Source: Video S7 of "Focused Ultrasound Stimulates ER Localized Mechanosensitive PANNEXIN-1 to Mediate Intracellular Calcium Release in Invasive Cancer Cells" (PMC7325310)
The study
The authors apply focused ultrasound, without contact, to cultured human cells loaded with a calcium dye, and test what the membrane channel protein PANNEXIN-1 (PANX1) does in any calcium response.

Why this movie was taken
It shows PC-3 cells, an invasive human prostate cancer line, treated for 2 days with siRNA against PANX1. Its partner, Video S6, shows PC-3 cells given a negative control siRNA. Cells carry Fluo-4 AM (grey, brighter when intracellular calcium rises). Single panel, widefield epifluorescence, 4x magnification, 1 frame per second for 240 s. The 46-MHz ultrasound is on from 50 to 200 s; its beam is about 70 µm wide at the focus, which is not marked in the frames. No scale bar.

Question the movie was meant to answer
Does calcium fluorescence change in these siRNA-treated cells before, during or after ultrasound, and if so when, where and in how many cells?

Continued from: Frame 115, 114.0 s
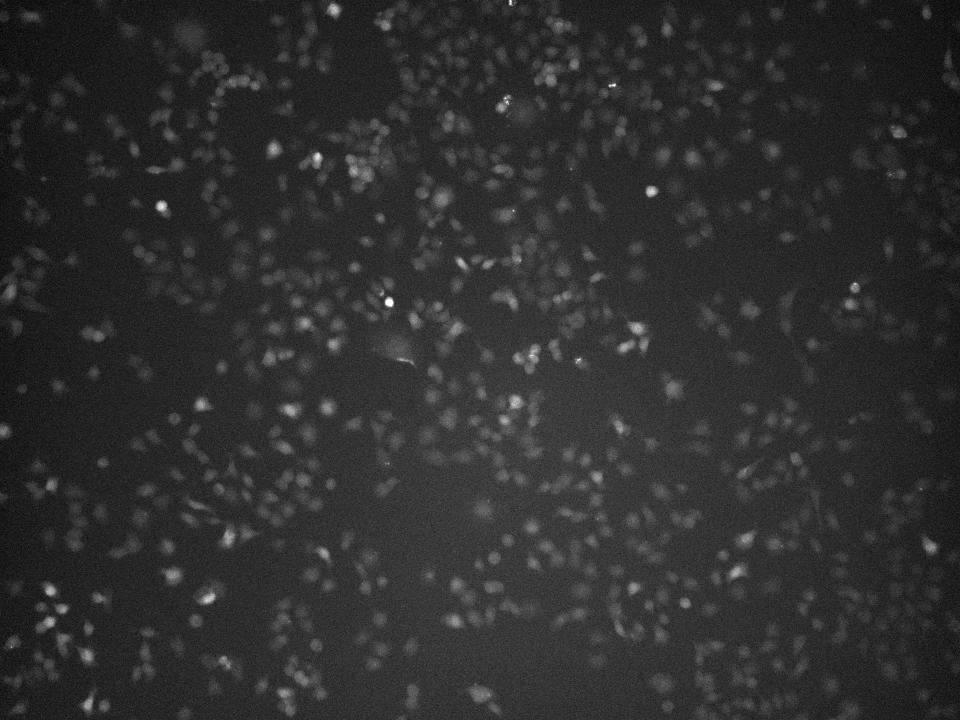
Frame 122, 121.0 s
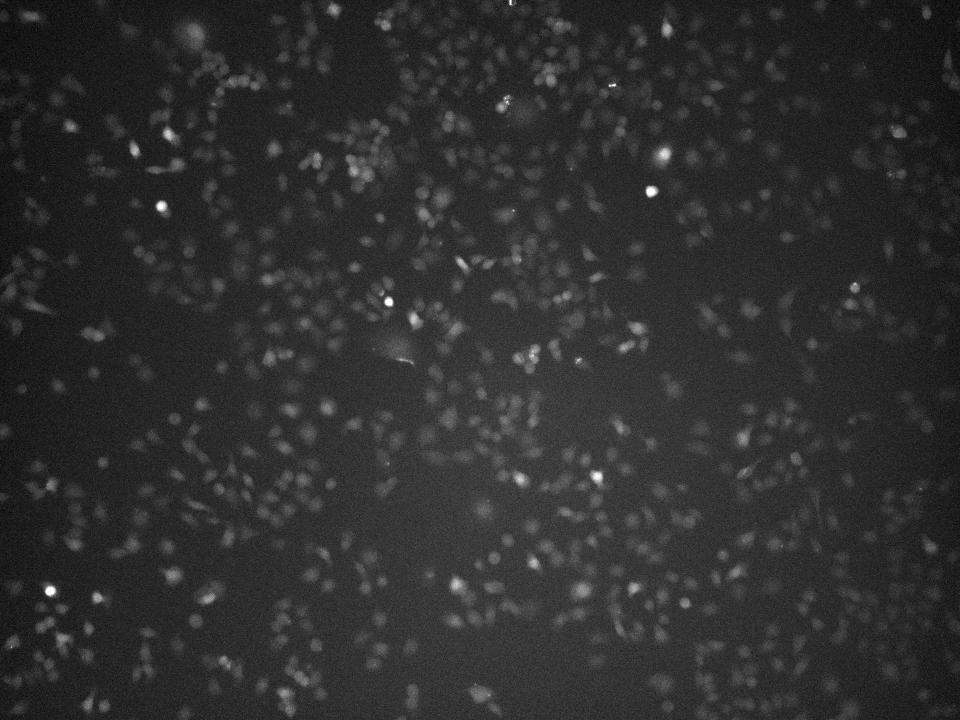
The PC-3 response holds a rough balance: about twenty cells raise calcium while a similar number recover, so nearly eighty stay raised at once. A cell in the group farthest from the displaced bright cell flares at 115 s and its neighbour follows within a second or so, and by 118 s others fire on the opposite sides of the field. One lies only two or three cell diameters from the displaced cell: it is the spread cell that the displaced one had covered before ultrasound, so calcium signalling still works in it. Two more, several diameters apart, rise in turn at 118 s and 120 to 121 s.

Such scattered late firing, about 70 s into ultrasound, suggests that a messenger, probably ATP, still lingers or is being replenished, reaching slower or less sensitive cells. The earliest of these flares remains bright 6 s later while most of its group fades, so release or entry outlasts clearance for different times in different cells. A few cells now fire again, one of them far from the centre for the second time in about 23 s, and two or three others re-brighten before their first rise has fully cleared. Refilled stores and working receptors are needed for that, so these cells at least are not desensitised.

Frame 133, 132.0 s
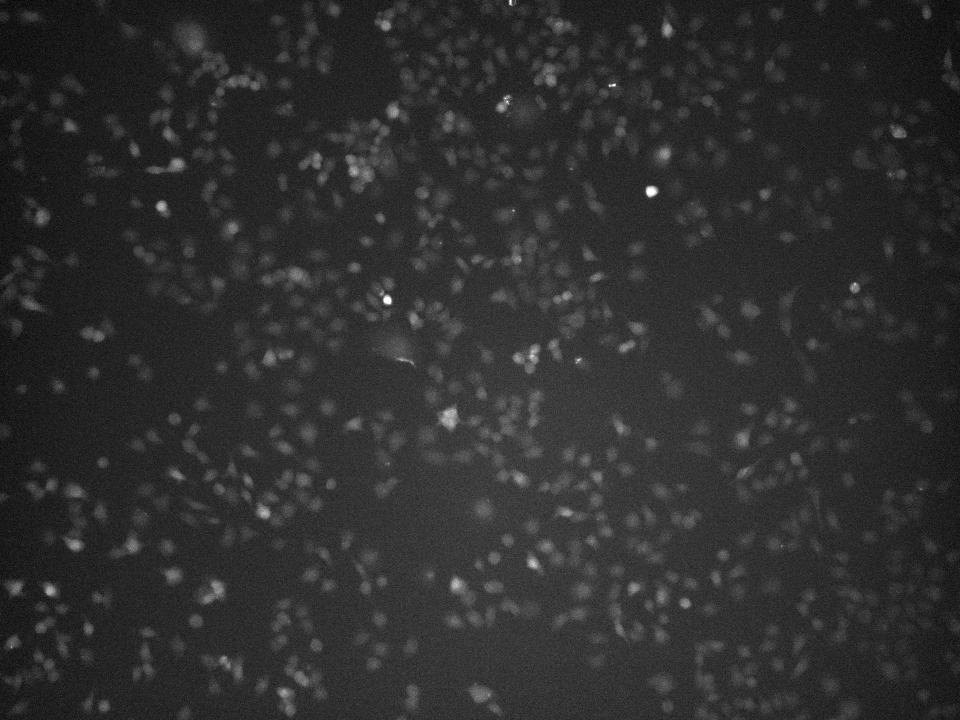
Recovery now outpaces new firing in the PC-3 population, although ultrasound remains on. Several of the brightest cells at 121 s lose much of their Fluo-4 signal by 132 s, including the cell beside the displaced bright one, so pumps are still returning calcium toward rest. More than twenty cells brighten, mostly more weakly than those they replace, and the number raised at once drops from nearly eighty to about sixty.

Timing still differs from cell to cell. One cell peaks at about 123 to 126 s and is clearly dimmer by 130 s. A broad cell or tight group, roughly nine cell diameters from the displaced cell, starts rising at about 126 s, is bright by 128 s and stays so at 132 s. Another, elsewhere, rises only at 130 to 132 s.

Weaker late responders could be less sensitive cells meeting a falling messenger level, perhaps ATP being degraded, or cells with smaller ER stores.

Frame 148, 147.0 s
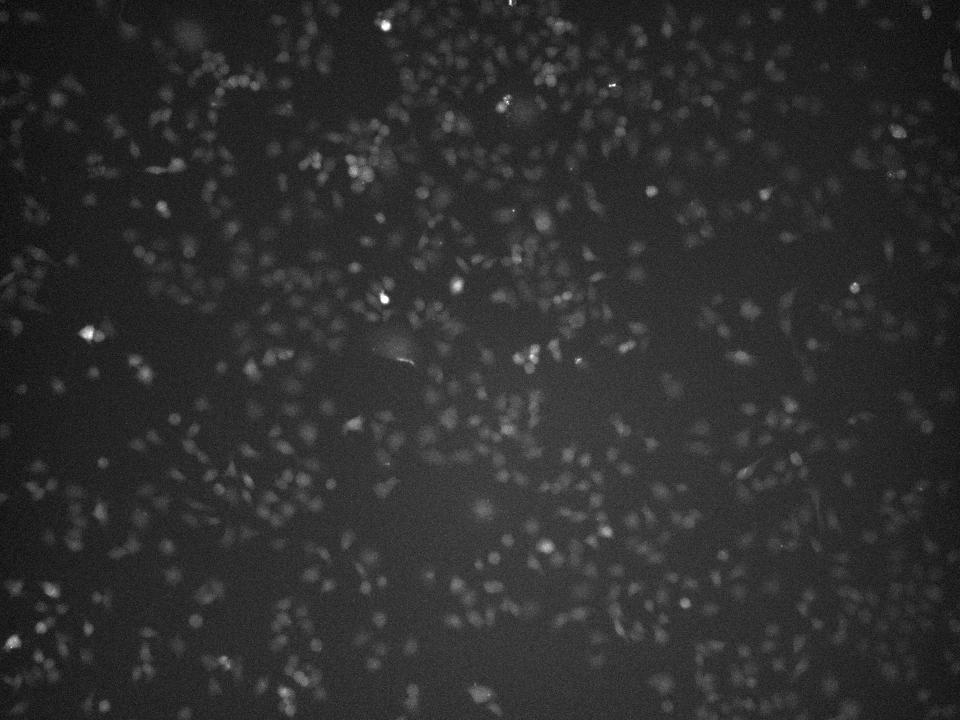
The PC-3 population is firing more sparsely, with recovery well ahead of recruitment, yet single cells can still mount strong calcium transients more than 80 s into ultrasound. Most of the cells that were bright at 132 s have dimmed, including the brightest, which fades by 140 s, and the broad late responder, which drops over about the same time; the number raised at once falls by about half. Some two dozen others brighten in turn, scattered from near the displaced bright cell to the field margins. One elongated cell rises by 134 s, peaks near 137 s and is almost back to its starting level by 147 s, a course that fits brief ER release cleared by pumps.

One of the two strongest first responders, about five cell diameters from the displaced cell, now fires again: it had recovered nearly to rest by 120 s, rises once more from about 140 s and is bright at 147 s. Its stores had refilled, and a stimulus still reaches it.

Strong late transients, including one at the margin that is still intense at 147 s, weaken my 132 s idea that late responders are feeble. Fewer cells probably now cross threshold, but those that do can still release plenty of calcium.

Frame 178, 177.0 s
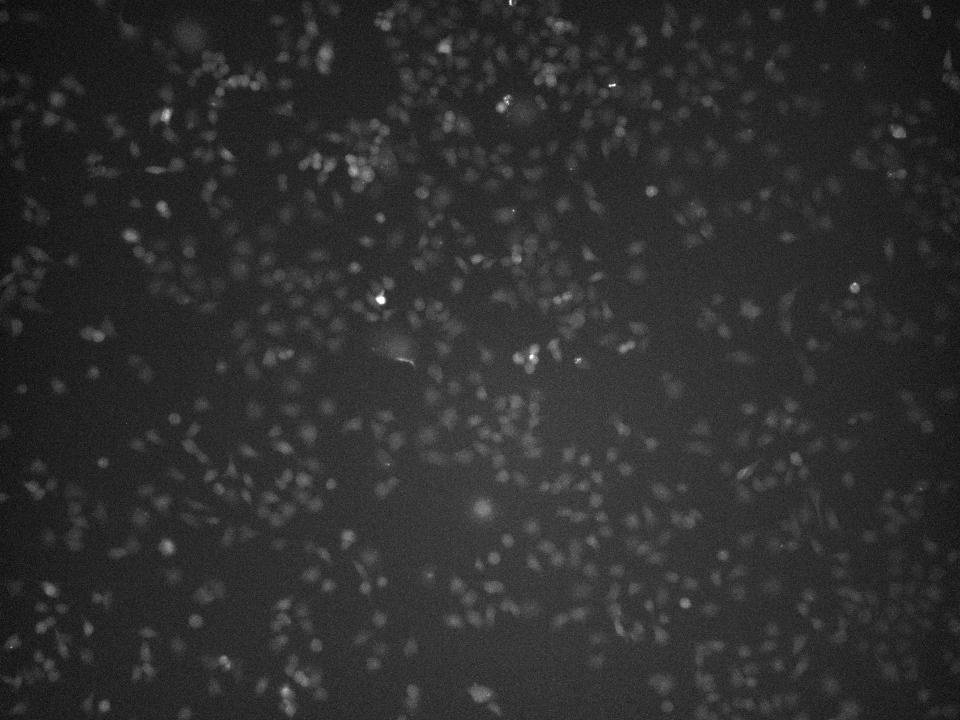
The calcium response is winding down while ultrasound is still on: the PC-3 cells now fire in ones and twos, about one new transient each second across the whole field, and clearance outruns recruitment. Nearly all the cells bright at 147 s have recovered, including the first responder a few cell diameters from the displaced bright cell, whose second transient fades between 152 and 162 s. New transients still arise far apart. Several neighbours in a marginal group are bright at 152 s, with one peaking near 157 s; another marginal cell peaks near 162 s and has almost recovered by 172 s. At least half a dozen of the transients are repeats, including a third one, at about 171 s, in one of the earliest responders. By 177 s about twenty responders remain, mostly moderate.

A blurred, isolated round cell, probably above the focal plane, rises from about 156 s, peaks at 164 to 168 s and then fades, lasting about as long as other cells' transients. With no touching neighbour visible, it favours a diffusible messenger over gap junctions.

Because some cells can fire two or three times, the decline is unlikely to be complete desensitisation or store loss everywhere. A falling messenger level, partial desensitisation or too few unfired sensitive cells could explain it, and without the control it cannot be credited to PANX1 loss.

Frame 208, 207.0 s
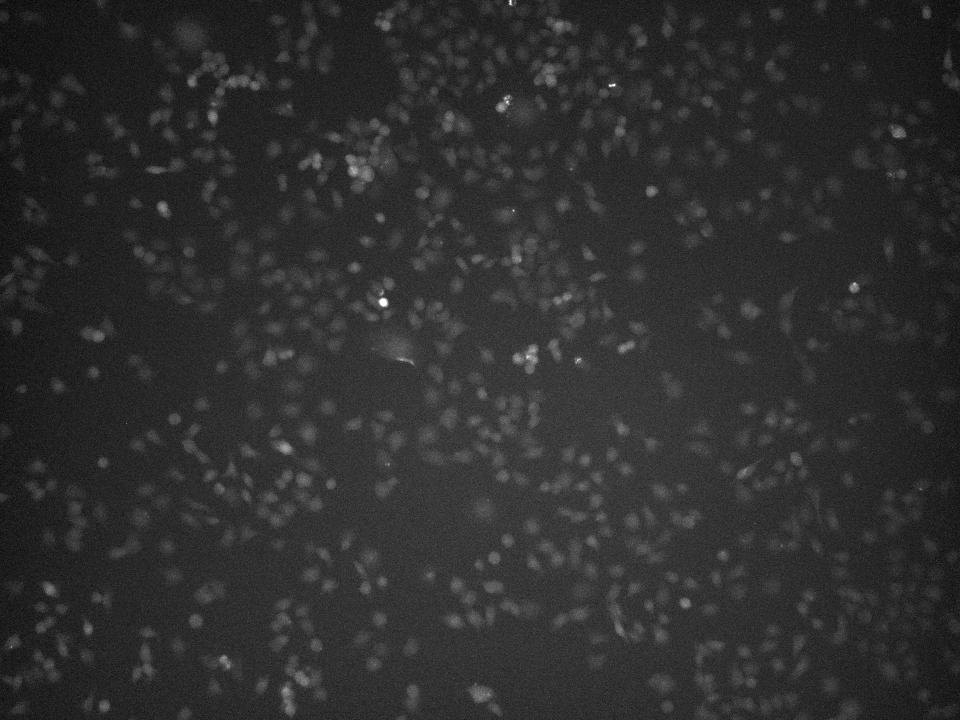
The PC-3 cells are mostly back at low calcium by the end of ultrasound, because new transients had become too rare to replace those being cleared while the beam was still on. Most moderate responders left at 177 s dim, and the blurred round cell drops close to background by about 187 s. Seven or eight cell diameters from the displaced bright cell, one cell peaks near 193 s and fades by 202 s. Three others fire around beam offset. Two, far apart, had already fired near 90 s and now begin rising before offset, peaking at about 203 and 206 s. The third, a few diameters from one of them, rises only from about 202 s. Switching off therefore does not immediately stop calcium signalling, as expected if lingering messenger or IP3 sustains ER release.

The displaced cell jumps back toward its starting side by about a third of its diameter between 198 and 202 s, then keeps creeping that way. The reversal begins 150 s after its first jump, exactly the length of the ultrasound, so the beam probably ran about a second earlier than its nominal times. This strongly links the movement to ultrasound force or flow and suggests a loosely tethered body relaxing.

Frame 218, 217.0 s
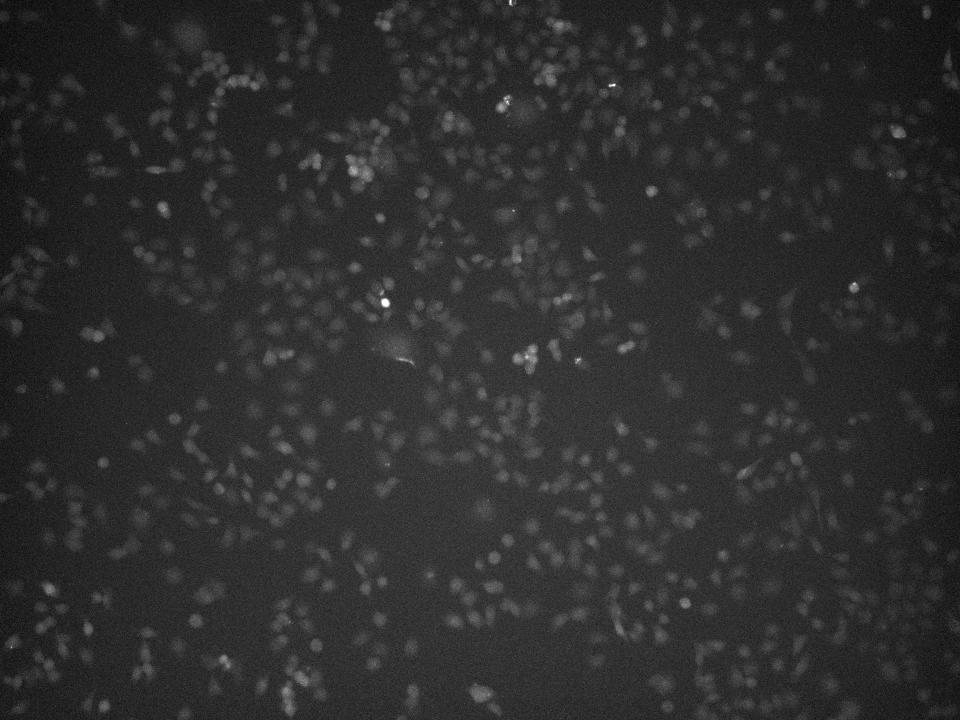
The PC-3 population has almost returned to rest 17 s after ultrasound ended: clearance continues, and no new calcium transient rises above the noise. Three cells still bright at 207 s, two of them in and beside the chain-like group near the margin and one in a distant spread group, dim toward the level of their neighbours by 217 s. Pumps in the plasma membrane and ER are probably finishing the removal of calcium released around beam offset, so these late signals look like isolated transients rather than a renewed wave.

The standing bright rounded cells and small clusters barely change, which fits dye load, thickness or lasting calcium overload better than signalling. The absence of a rebound suggests that any remaining ATP-like messenger is now below threshold, or that cells are desensitised. Because firing had already become rare before 200 s, this quiet cannot be credited to switching off alone, nor to PANX1 depletion without the control.

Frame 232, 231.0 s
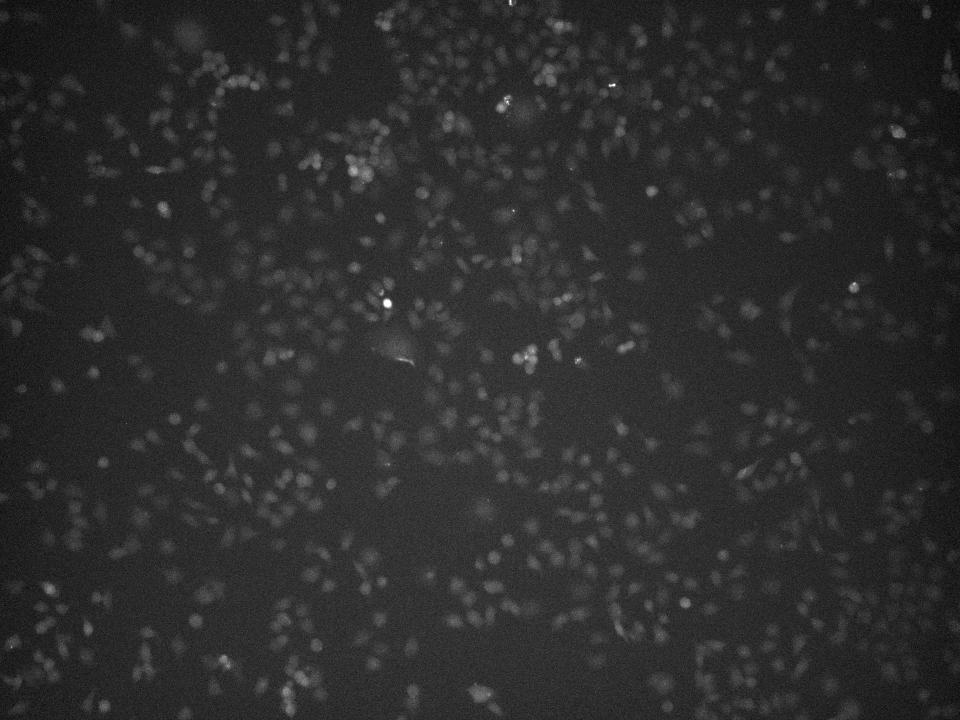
The PC-3 population is now at rest, with low, steady cytosolic calcium 31 s after ultrasound ended. No cell shows a Fluo-4 rise that outlasts frame-to-frame noise, and the standing bright cells and clusters hold their level. Entry and leak are again balanced by the pumps, and most cells that fired look much like their silent neighbours. The transients were therefore largely reversible, with no sign of widespread membrane damage or lasting calcium overload in the adherent cells.

The displaced bright cell creeps back by about a fifth of its diameter since 217 s with the beam off. Slow return after a quick step at beam offset is what a viscoelastic tether would do once the push ends, though residual flow in the medium could add to it.

PANX1-depleted cells can thus respond, spread the signal and recover. Whether depletion reduced the number of responders, delayed them or shortened the response still depends on the control siRNA movie and on how complete the knockdown was.

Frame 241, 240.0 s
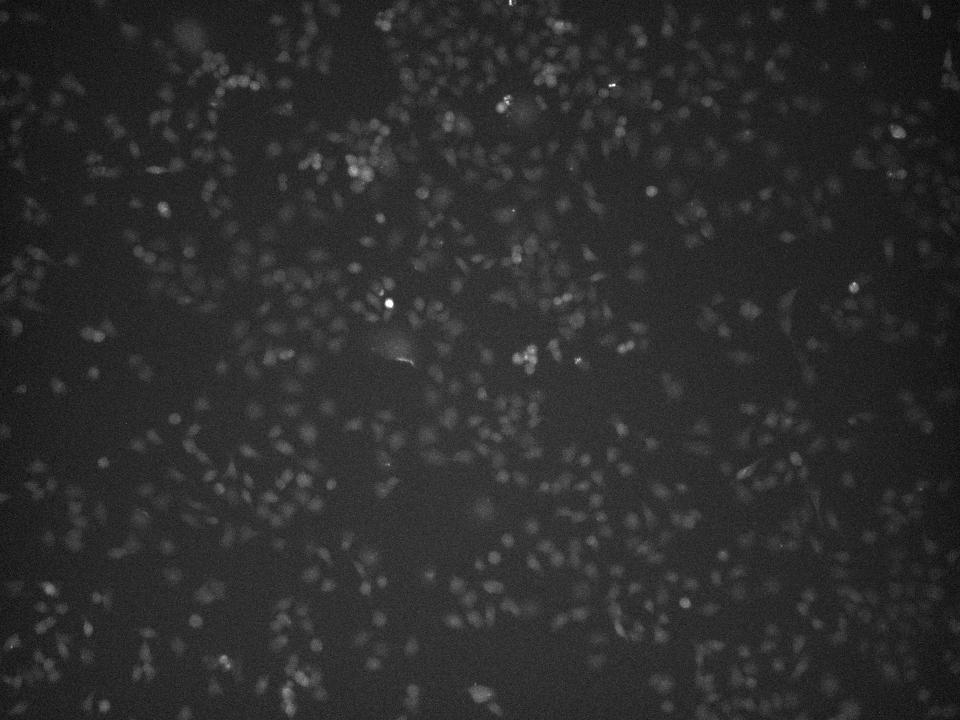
The PC-3 population stays at rest to the end of the recording, 40 s after ultrasound: no cell shows a Fluo-4 rise beyond frame-to-frame noise, and the cells that stand out hold their level. Pumps again match entry and leak, with no rebound and no spontaneous firing, much like the first 50 s. This quiet cannot show whether all ER stores have refilled or receptors have resensitised, although the cells that fired twice during ultrasound show that some can do both within about 30 to 110 s.

The displaced bright cell still creeps slightly toward its starting place with the beam off, so slow relaxation of a loose tether or residual flow remains likelier than direct ultrasound force at this stage.

Over the whole movie, roughly 200 of about 750 PANX1 siRNA-treated cells responded. The first crept up from about 16 s and fired about 25 s into ultrasound, the response spread patchily across bare gaps, and most cells recovered before the beam stopped. In the control siRNA movie over 90% of cells fired, half of them within about 22 s of onset. Depletion therefore goes with fewer and later responders, though this compares one dish with one dish and the knockdown achieved is not shown.

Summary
PC-3 cells hold cytosolic calcium low by pumping it out and into the ER, and Fluo-4 brightens when release or entry outruns the pumps. These PANX1 siRNA-treated cells were quiet before ultrasound. A loosely held bright cell jumped between 48 and 49 s, probably true beam onset. One cell then crept up from about 66 s, and by 75 s six scattered cells were rising. Recruitment spread loosely outward across bare gaps, reaching about thirty cell diameters by 92 s and the field margins by 100 s. Firing was scattered and asynchronous, peaking near 106 s with almost ninety cells raised at once, each typically for 10 to 20 s. It became sparse after about 132 s with the beam still on; three transients straddled or followed offset, and the cells were at rest by 217 to 240 s. The pattern fits a diffusible messenger, probably ATP, triggering ER release in cells with differing thresholds, perhaps helped by relay or ultrasound-driven flow. In earlier work PC-3 waves crossed a cell-free gap and were blocked by 2-APB, which inhibits IP3 receptors and TRP channels [PMC5545605]. Neither the messenger nor the calcium source was measured here.

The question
Yes, calcium fluorescence changes, almost entirely during ultrasound. No rise appears before 50 s; six cells are raised at 75 s, nearly ninety at 106 s, about twenty at 177 s and none at 240 s. In all, roughly 200 of about 750 cells respond (27 to 30%), most densely around the first responders and fewest on the side away from the displaced cell. The negative control siRNA movie (S6) differs sharply: over 90% of cells respond, with a median rise at 71 s rather than about 108 s. Responding cells brighten by a similar factor in both, about 3.4 to 3.6 times baseline. PANX1 siRNA thus goes with fewer and later responders, not clearly with weaker ones. That is one dish against one, with different cell density and dye brightness, and no knockdown measurement. The focus is unmarked, so position relative to it is inferred.

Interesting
First, the first responders creep up for several seconds before firing, about 25 s after the loose cell moved. This suggests messenger or IP3 build-up to a regenerative threshold rather than immediate channel opening; the control's earlier response would fit faster build-up when PANX1 is present. I am confident of the delay, not its cause. Adding apyrase and imaging extracellular ATP would test it.

Second, firing fades under continuing ultrasound, although at least 14 cells fire two or three times, including two of the first responders. Universal desensitisation or store depletion therefore cannot be the whole explanation; a falling messenger level or partial desensitisation could. Added ATP, a second pulse and ER calcium imaging could separate these.

Third, the displaced cell jumps at 48 to 49 s, creeps to about four of its own diameters from its start, reverses at 198 to 199 s and regains about one diameter by 240 s. Jump and reversal are 150 s apart, the length of the stimulus, so ultrasound force or flow almost certainly moved it and the frame clock is about a second off. It was pushed away from the first responders, which probably places the focus among them. Tracer beads and repeated pulses would test this.

